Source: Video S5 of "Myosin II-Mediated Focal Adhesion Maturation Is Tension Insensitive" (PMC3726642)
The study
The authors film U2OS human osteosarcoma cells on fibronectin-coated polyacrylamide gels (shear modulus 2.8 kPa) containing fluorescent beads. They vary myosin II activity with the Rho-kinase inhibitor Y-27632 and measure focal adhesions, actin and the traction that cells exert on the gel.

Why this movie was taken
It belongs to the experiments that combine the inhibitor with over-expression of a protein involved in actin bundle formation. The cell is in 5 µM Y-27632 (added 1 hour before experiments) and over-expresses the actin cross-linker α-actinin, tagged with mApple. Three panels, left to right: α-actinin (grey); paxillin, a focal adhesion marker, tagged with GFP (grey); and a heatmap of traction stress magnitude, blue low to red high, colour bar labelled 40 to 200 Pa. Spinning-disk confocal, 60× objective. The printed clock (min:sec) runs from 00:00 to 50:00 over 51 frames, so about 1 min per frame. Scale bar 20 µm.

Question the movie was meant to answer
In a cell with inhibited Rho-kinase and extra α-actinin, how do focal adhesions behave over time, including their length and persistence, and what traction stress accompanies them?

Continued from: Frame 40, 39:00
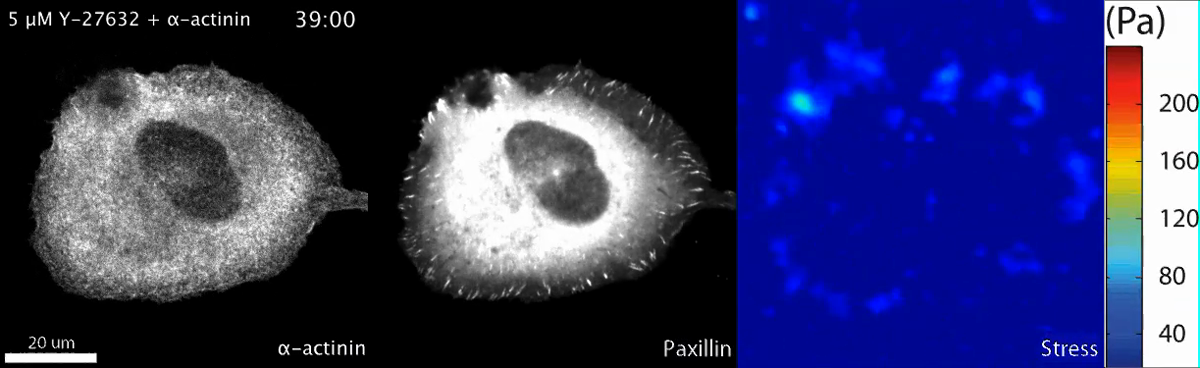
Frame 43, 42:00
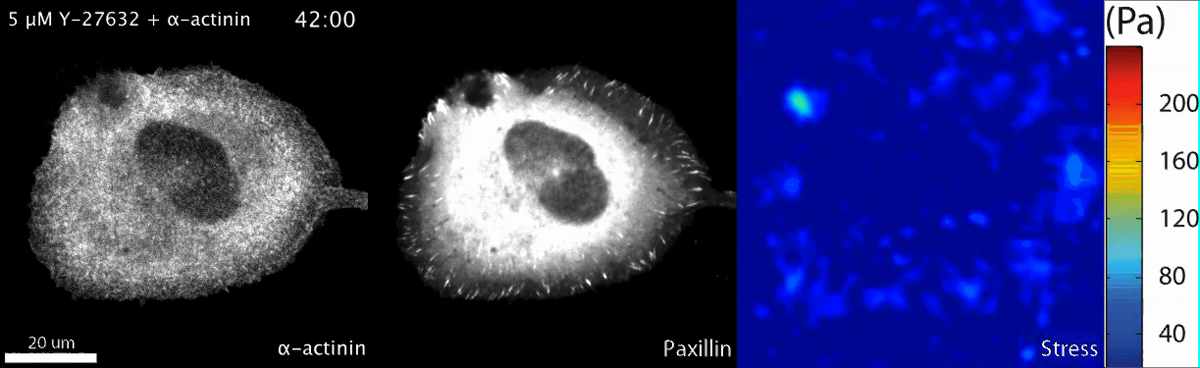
The cell narrows its pull onto one long-lived site beside the dark rounded region while it finishes releasing an adhesion on the flank. Traction at the site broadens at just under 100 Pa, then sharpens at 41:00 into a compact core near 140 Pa and remains around 115–120 Pa at 42:00. Unlike the one-frame peaks at 19:00 and 35:00, this rise spans two maps, so real extra loading is more likely. Its neighbour beside the dark region fades almost to background by 42:00, and the flank toward the tail, briefly near 75 Pa at 40:00, also slackens. The tail's base strengthens at 40:00 and stays loaded at roughly 60–70 Pa, probably supplying part of the balancing pull.

The tip plaque on that flank dwindles to a trace as the pointed tip flattens, and the edge plaques beside it remain weak. At the strongest site, plaques show no further lengthening over these three minutes, and no thick α-actinin bundle appears behind them. Residual actomyosin is probably concentrating tension on established adhesions. The widespread weak traction across from the dark region at 42:00 is harder to trust, because similar spots lie on bare gel and under the cell.

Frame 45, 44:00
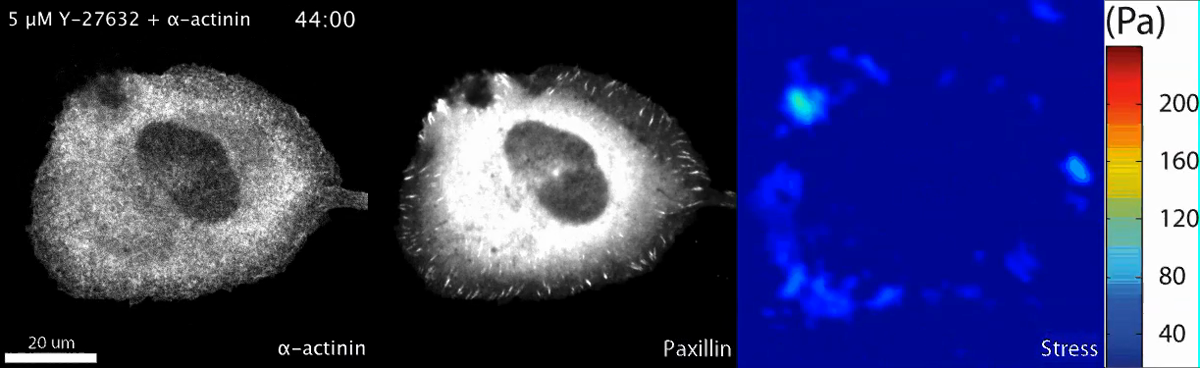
The cell's weak pull settles into a ring around its edge, with two anchors at opposite ends, while one flank continues to let go. Beside the dark rounded region, traction broadens around a core near 130 Pa at 43:00 and is still about 110 Pa at 44:00. The load has now stayed high for four maps, unlike the one-frame peaks. The tail's base narrows to a compact spot near 75–80 Pa, while the flank between the two falls almost to background.

On that unloading flank the plaque in the pointed tip has now all but vanished, and the outer edge plaques hold only about a third of the paxillin they had at 00:00, so not every adhesion survives here. Plaques slightly further in on the same flank persist.

Along the margin opposite the tail, traction joins into a nearly continuous band of roughly 50–70 Pa, strongest at the corner. Because this band emerges as central spots clear, some of the weak corner signal I doubted at 42:00 was probably real.

Plaques at the most loaded site do not lengthen over these two minutes, and α-actinin stays mottled. Residual actomyosin is probably redistributing tension through the adhesions that remain.

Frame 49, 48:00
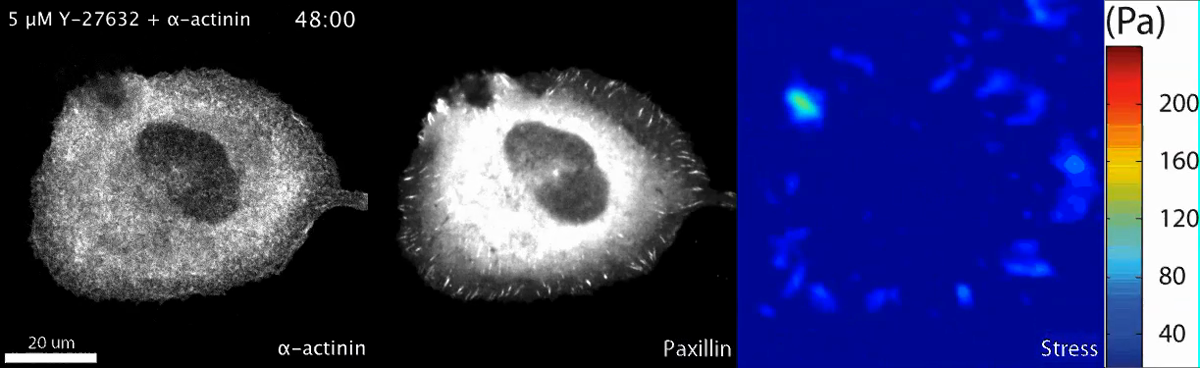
The cell remodels its grip at the tail's base while its strongest pull stays beside the dark rounded region. Along one edge of the tail's base, separate paxillin plaques line up and join between 44:00 and 47:00 into a nearly continuous streak about 6–7 µm long, against about 4 µm before. A faint α-actinin strand runs along it. This is the clearest adhesion lengthening so far, and it happens under only about 60–75 Pa. Extra cross-linker may be bundling actin along this edge, though joining of neighbouring plaques explains much of the length and the α-actinin may simply sit in the plaque.

Beside the dark region, the core stays near 110–120 Pa and is about 125 Pa at 48:00, so its high load has persisted since about 41:00. Another plaque group flanking the dark region also stretches further inward, although traction there is only about 50–70 Pa. Length and local load therefore do not track each other simply.

The band opposite the tail breaks up by 45:00, rebuilds at the corner by 46:00 and is fragmented again at 48:00. The tip plaque on the flank between the dark region and the tail is gone. A thin α-actinin-rich rim appears on that flank at 46:00–47:00 and fades without leaving a thick bundle, as expected of a small ruffle or cortical actin.

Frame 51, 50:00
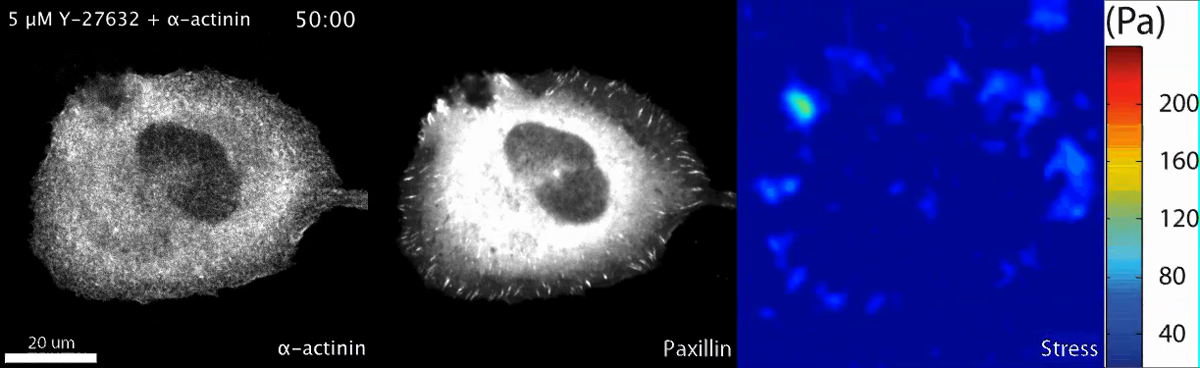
The cell ends the recording with most of its grip intact but unevenly remodelled. The site beside the dark rounded region eases to about 115 Pa at 49:00, then returns to about 125 Pa. The tail's base stays loaded around 70–75 Pa, beneath the long paxillin streak, and the flank between the two strengthens modestly even though its outer plaques have faded. Patches across from the dark region mostly fade by 50:00. That last map also shows central spots without distinct plaques, so small gains are uncertain. A thin α-actinin-rich rim beside the tail's base builds no thick bundle and probably marks cortical actin or a ruffle.

About two thirds of the distinct plaques seen at 00:00 still have a plaque at the same site, mostly under 40–80 Pa, so persistence here does not need high traction. Most keep their length, a few at the tail's base and beside the dark region have lengthened, and the outer plaques of one flank have been lost along with much of their traction. Extra cross-linking probably helps stabilise the survivors, but one cell cannot show it. Because filming began over an hour into treatment, some plaques may also have elongated beforehand.

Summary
The U2OS cell grips its gel through paxillin-rich focal adhesions, and actomyosin pulls on the gel through them. With Rho-kinase inhibited, the pull is weak and peripheral, mostly 40–80 Pa, and α-actinin builds no thick stress fibres; it stays mottled, with short streaks at the brightest plaques. About a hundred short, inward-pointing adhesions line the margin at 00:00. Roughly two thirds of the distinct ones still have a plaque at the same site at 50:00.

Minute to minute, tension is more changeable than the grip: patches load and unload over plaques that stay. Over tens of minutes the two drift together on one flank. Between the dark rounded region and the tail, traction falls from about 90 to 60 Pa, the edge plaques lose about two thirds of their paxillin, one tip plaque first doubles and then vanishes by about 44:00, and the margin retracts 1–2.5 µm. At the tail's base, traction becomes stronger from about 22:00, one plaque lengthens from about 1.7 to 3.5–4 µm, and by 45:00–47:00 neighbouring plaques join into a streak of about 7 µm with a faint α-actinin strand. The site beside the dark region pulls hardest: brief peaks at 19:00 (about 150 Pa), 23:00 and 35:00, then roughly 110–135 Pa from 41:00. Total traction falls by about a quarter to a third, so pull becomes concentrated there. Residual myosin activity is the likeliest source.

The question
The movie answers partly. Adhesions are short, mostly 1.5–2.5 µm with a few above 3 µm, and long-lived: about 80% of sites are still occupied after 20 minutes. They accompany low traction, so persistence does not require high or steady traction here. Most do not lengthen; a few do, at the tail's base (compare 20:00, 35:00 and 50:00) and beside the dark region, while the flank loses plaques (30:00 to 45:00). The number of plaques falls by about a fifth.

In the companion movies, sites in a cell given 5 µM Y-27632 alone persist somewhat less (about 60–70% after 20 minutes) under similar or lower traction, and an untreated cell turns over more (45–50%) while pulling above 200 Pa. This fits stabilisation by α-actinin, but one cell per condition, different image noise and protrusion in the controls prevent a conclusion. Any elongation in the first hour of drug was missed.

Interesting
1. Plaques ignore brief unloading (18:00, 32:00) yet fade where unloading lasts (the flank, 25:00–45:00). Adhesions may average load over many minutes, or disassembly may itself remove the load. I am confident of both patterns, not of the cause. Test: track single plaques with higher-resolution traction, with and without α-actinin, and measure paxillin exchange by FRAP.

2. The strongest traction recurs beside the dark rounded region, where plaques gain about 15% paxillin while those on most other margins lose some. This region excludes both proteins and could be a large vacuole or a thin or non-adherent patch that concentrates load on its neighbours. The location is clear, though paxillin saturates the display there; the link may be chance. Test: image membrane and volume markers in three dimensions, and survey other cells.

3. Paxillin signal outlines two dark nuclear lobes, with a small bright spot between them throughout. The cell may be binucleate or have a lobed nucleus, and the spot could be at the centrosome; the drug-only cell shows a similar spot over its nucleus, so extra α-actinin is not needed for it. Confidence is low. Test: DNA and pericentrin staining, and comparison with untreated cells.

